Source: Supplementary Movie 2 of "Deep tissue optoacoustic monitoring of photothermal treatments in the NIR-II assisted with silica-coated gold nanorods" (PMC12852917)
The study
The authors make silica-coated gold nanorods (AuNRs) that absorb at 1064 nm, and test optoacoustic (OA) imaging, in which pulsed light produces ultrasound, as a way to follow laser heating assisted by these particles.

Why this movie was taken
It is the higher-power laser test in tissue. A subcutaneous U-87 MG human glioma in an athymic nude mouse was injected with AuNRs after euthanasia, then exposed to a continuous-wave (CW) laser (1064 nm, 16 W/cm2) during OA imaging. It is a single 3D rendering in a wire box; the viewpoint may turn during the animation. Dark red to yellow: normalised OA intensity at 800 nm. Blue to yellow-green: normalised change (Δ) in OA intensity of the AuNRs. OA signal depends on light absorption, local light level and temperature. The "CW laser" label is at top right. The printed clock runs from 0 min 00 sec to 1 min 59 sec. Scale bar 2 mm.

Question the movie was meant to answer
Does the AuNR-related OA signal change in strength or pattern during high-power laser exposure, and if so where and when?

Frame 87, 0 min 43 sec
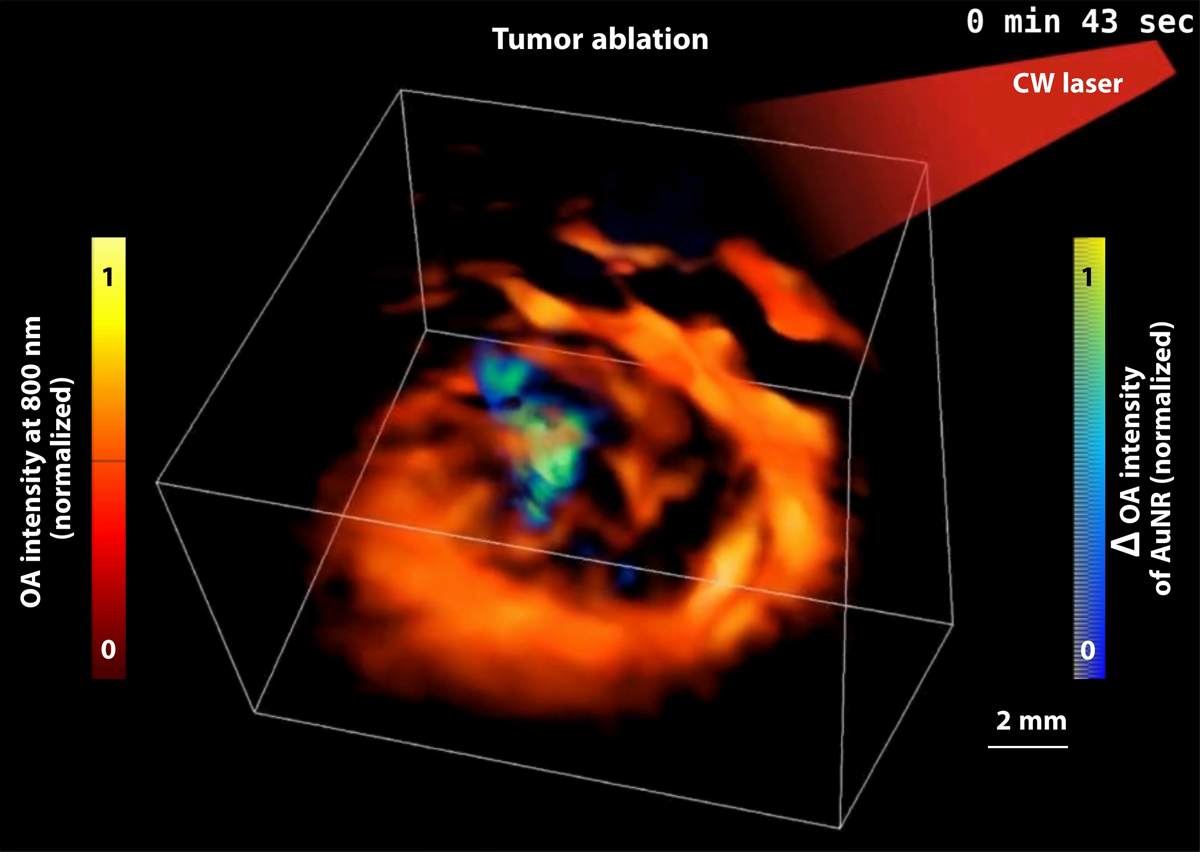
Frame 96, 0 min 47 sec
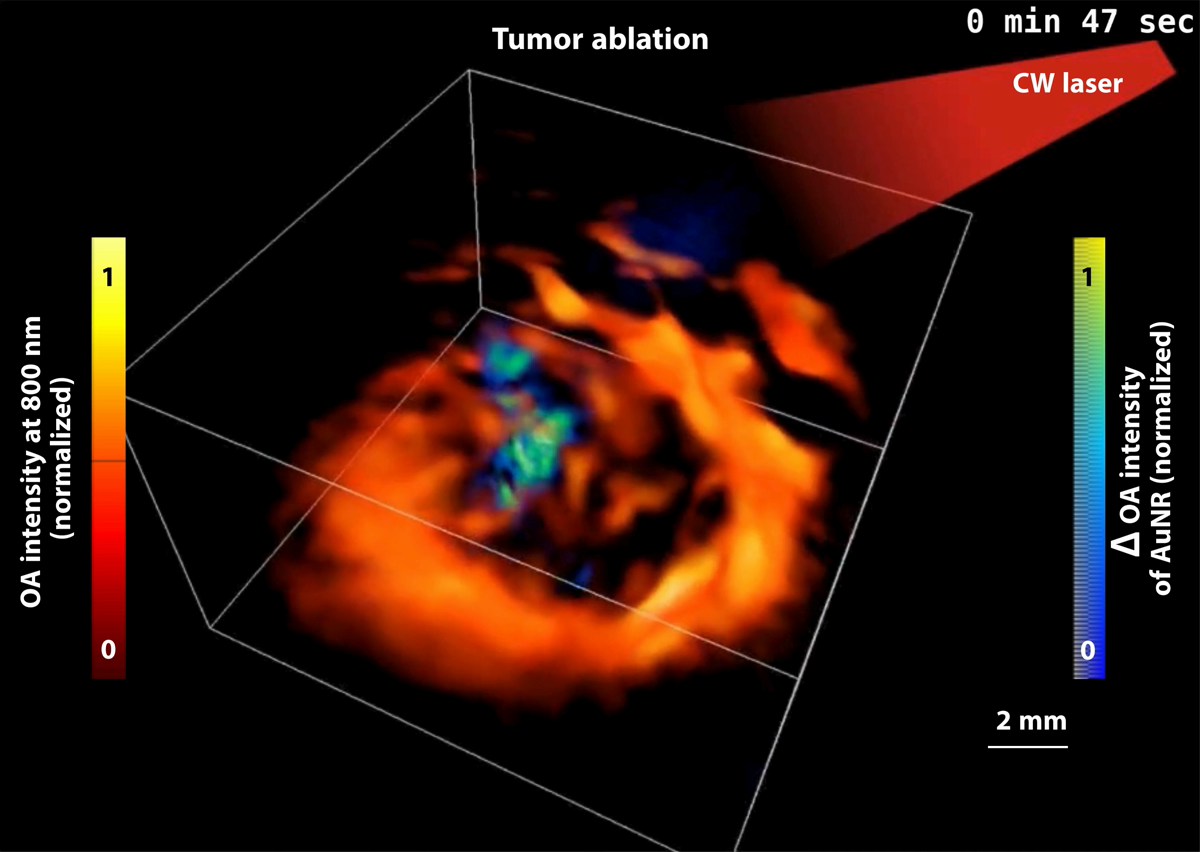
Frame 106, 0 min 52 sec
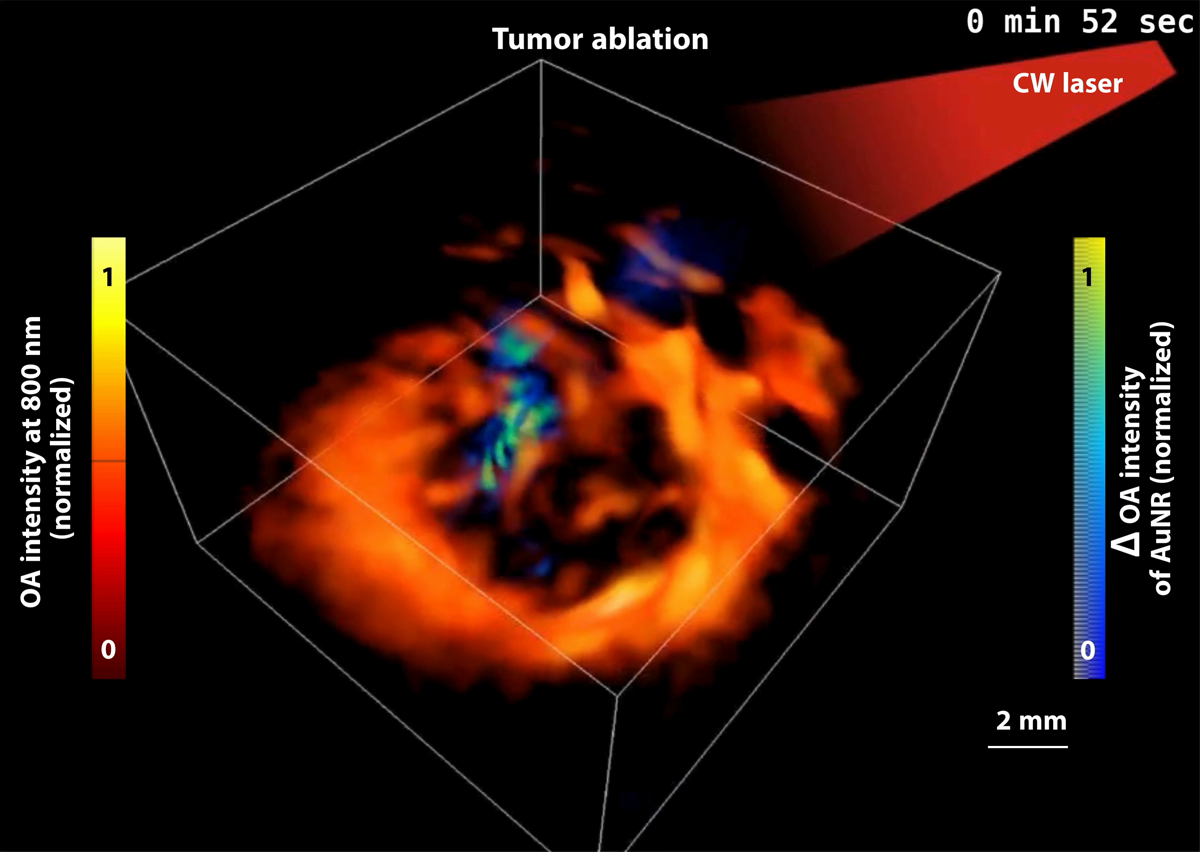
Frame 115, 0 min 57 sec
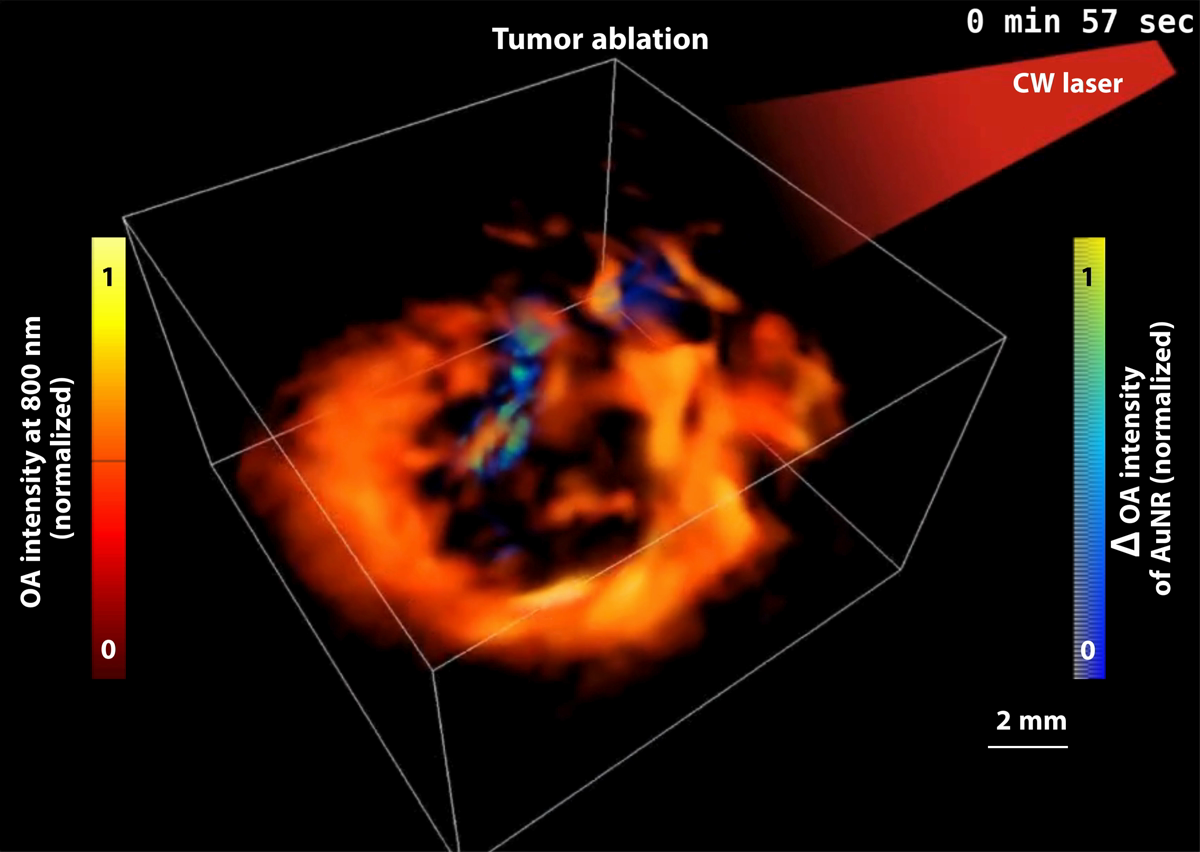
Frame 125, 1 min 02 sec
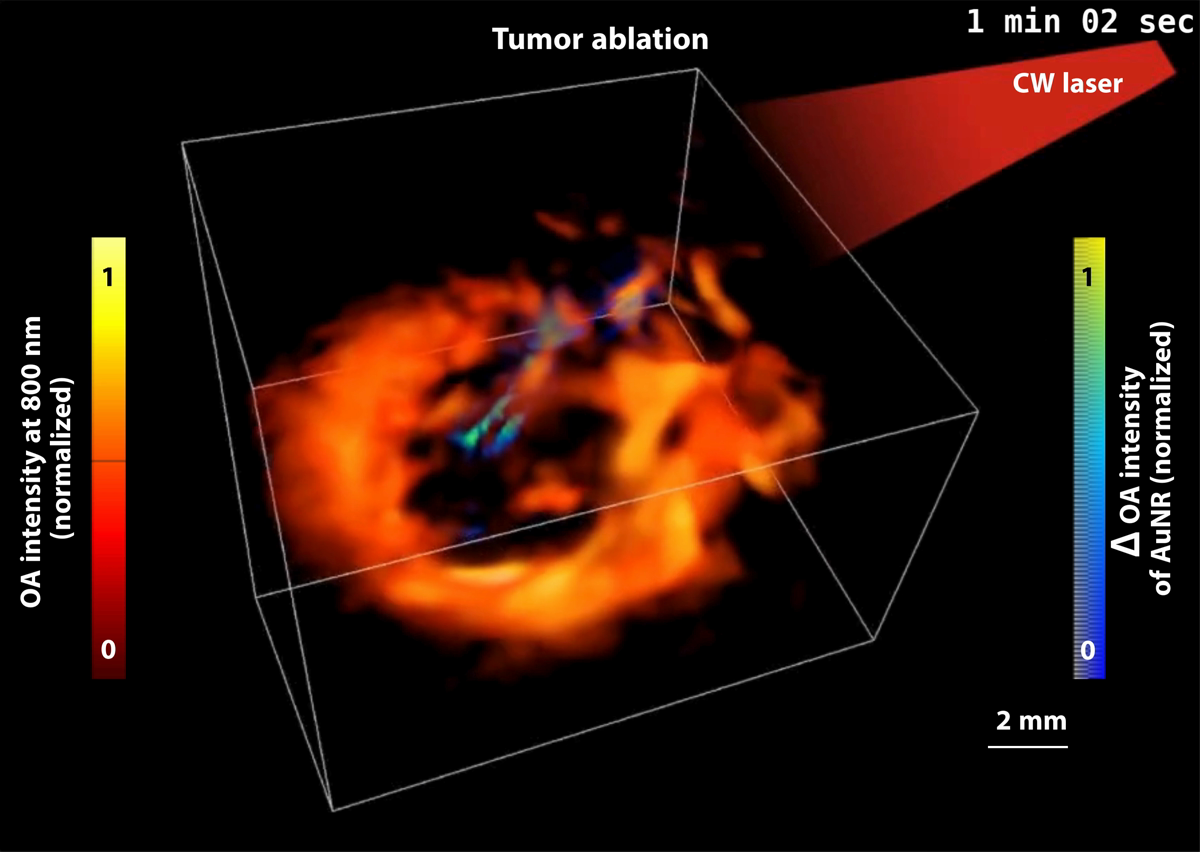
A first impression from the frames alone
A smooth, heated nanorod lobe breaks abruptly into parallel strands during exposure. Frames: the lobe is nearly continuous up to about 47 s. It opens into roughly parallel mid-level strands separated by gaps within about a second near 48 s, then loses more signal near 56 s. The view turns little across either step and the beam is still drawn. Knowledge: simple warming should raise the signal, and progressive nanorod reshaping should dim the hottest parts gradually. Inference: a threshold event is plausible, such as coagulation or shrinkage, gas or steam, or a sound-speed change that puts the heated volume out of register with its baseline so that positive and negative difference fringes form and only the positive ones are drawn. Fringes would mean that part of the apparent loss is geometric rather than chemical. Stepwise map updating could sharpen the timing.

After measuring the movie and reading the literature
Heated gold-rod spot rearranges, then dims, in steps
In one mouse tumour filled with gold nanorods and cooked with a laser, part of the nanorod image rearranged into narrow strands within about a second and dimmed suddenly some eight seconds later, as sudden tissue damage might cause, but the one movie cannot show what caused it.

The cause of this event cannot be tested from the movie: it needs signed raw volumes at a fixed view, sound-speed correction, and a record of gas or cavitation. What follows rests on one tumour and one rendering.

A mouse tumour filled with silica-coated gold nanorods was heated to ablation. The first reader saw a smooth lobe break abruptly into strands near 48 s. The abruptness is real: with rotation removed, frames 96-97 show the largest lobe change of 70 consecutive pairs, and 97-99 the third largest, while the neighbouring ring and viewpoint move normally. The measure also finds heating onset and a viewpoint jump at 120-121.

Three parts of the description need correcting. The lobe was not smooth: strands stood at its tip during earlier heating, and gaps crossed 6 of 7 measured lines at frame 96, just before the step. Only one edge splits. The first step loses no net signal; brightness is gained beside where it is lost. The second step, near 56 s, is loss only: 481 pixels dim and none brighten.

The movie ends almost at its starting view. The lobe there differs far more from its first frame (14.4 levels) than neighbouring frames do (3.8-4.2), and its texture is coarser in all frames sampled, though the number of pieces is 3 both times. A lasting change 47 s after the beam goes off argues against a purely thermal, reversible sound-speed artefact. It does not exclude fringes from a permanent shift.

I favour abrupt tissue damage, at about even odds: coagulation with shrinkage or lysis, perhaps with gas voids. The ablated spot shows necrosis with empty spaces, but nothing times those spaces to the steps, and sectioning can make holes. Rod degradation cannot explain the first step, but may add to later loss: continuous-laser stability was checked at 8 W/cm2, not 16.

The authors report pattern changes and an irregular signal, ascribed to coagulation and cell lysis. Their trace drops near 48 and 57 s, close to both steps, yet its onset is about 4 s late and it loses signal where the movie lobe does not. They do not describe strands, speed or persistence. The nearest opened paper, PMC13500822, reports abrupt downturns at coagulation during focused ultrasound. What is left is a spatial detail: rearrangement, then loss, in a nanorod lobe. It merits a fixed-view re-render, not a stronger claim.

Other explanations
(a) Misregistration with the baseline (sound speed or shift) giving one-sided fringes: about 0.3. For: bipolar change at 96-97, spacing near the band limit (0.1-8 MHz), early tip strands, a map labelled as difference. Against: a purely thermal, reversible effect should follow temperature and fade on cooling, but there are steps and a lasting difference; 113-114 is loss only; the overlay is already visible before the beam. A permanent shift could still give fringes and would merge with the best explanation. Untested without negative values.
(b) Nanorod photodegradation: about 0.1 for the steps, likelier for slow loss. Coated rods lost about 65% in 50 s at 9 mJ/cm2 pulsed light (read by eye, Fig. 1B); the pulse energy in this movie is not stated. CW photostability was checked at 8 W/cm2 (3 trials, Fig. 1G), not 16, so the authors' statement does not exclude it here. Against: it cannot produce gain beside loss at 96-99.
(c) Rendering or viewpoint: about 0.05 for the steps, but it explains 120-121 and much of the apparent loss between frames 100 and 125.
(d) Noise or map updating: about 0.05. Stepwise updating could sharpen timing but not select these pairs from 70.

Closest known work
Nearest opened: PMC13500822 (passages), 3D optoacoustics of focused-ultrasound lesions. The signal rises then turns down, with an "abrupt OA downturn associated with coagulation" in the sheep analysis (1 sheep), attributed to irreversible scattering change. Same: rise, then threshold reversal. Left as new here: a stepwise spatial rearrangement into strands in a nanorod lobe, with a loss step about 8 s later.
PMC10203775 (opened): optoacoustic-ultrasound of ablation including a post-mortem mouse; slope changes ascribed to cavitation and coagulation, image distortion to radiation force and sound-speed change. Signal rises; no splitting.
PMC5575057 (opened passages): thermometry limited by coagulation above about 50 C; no pattern breakup in those passages.
PMC12346267 (keyword check only, no match): gold nanostar photothermal therapy with photoacoustic thermometry.
Searches in checks found no report of a nanorod lobe splitting into strands.

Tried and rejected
Whole-frame overlay intensity: dominated by rotation. Camera jump at 96-97: rejected. Spike at 120-121 as a third event: viewpoint jump. Single-line test that no gap existed before 97: overturned by seven lines. Piece count as proof of fragmentation: no difference, 3 and 3. 113-114 as weak: overturned. Movie 1 as a temporal control: no laser or clock. One clock offset to Fig. 3F: fails. The first ring-control script gave no output; replaced by a check.

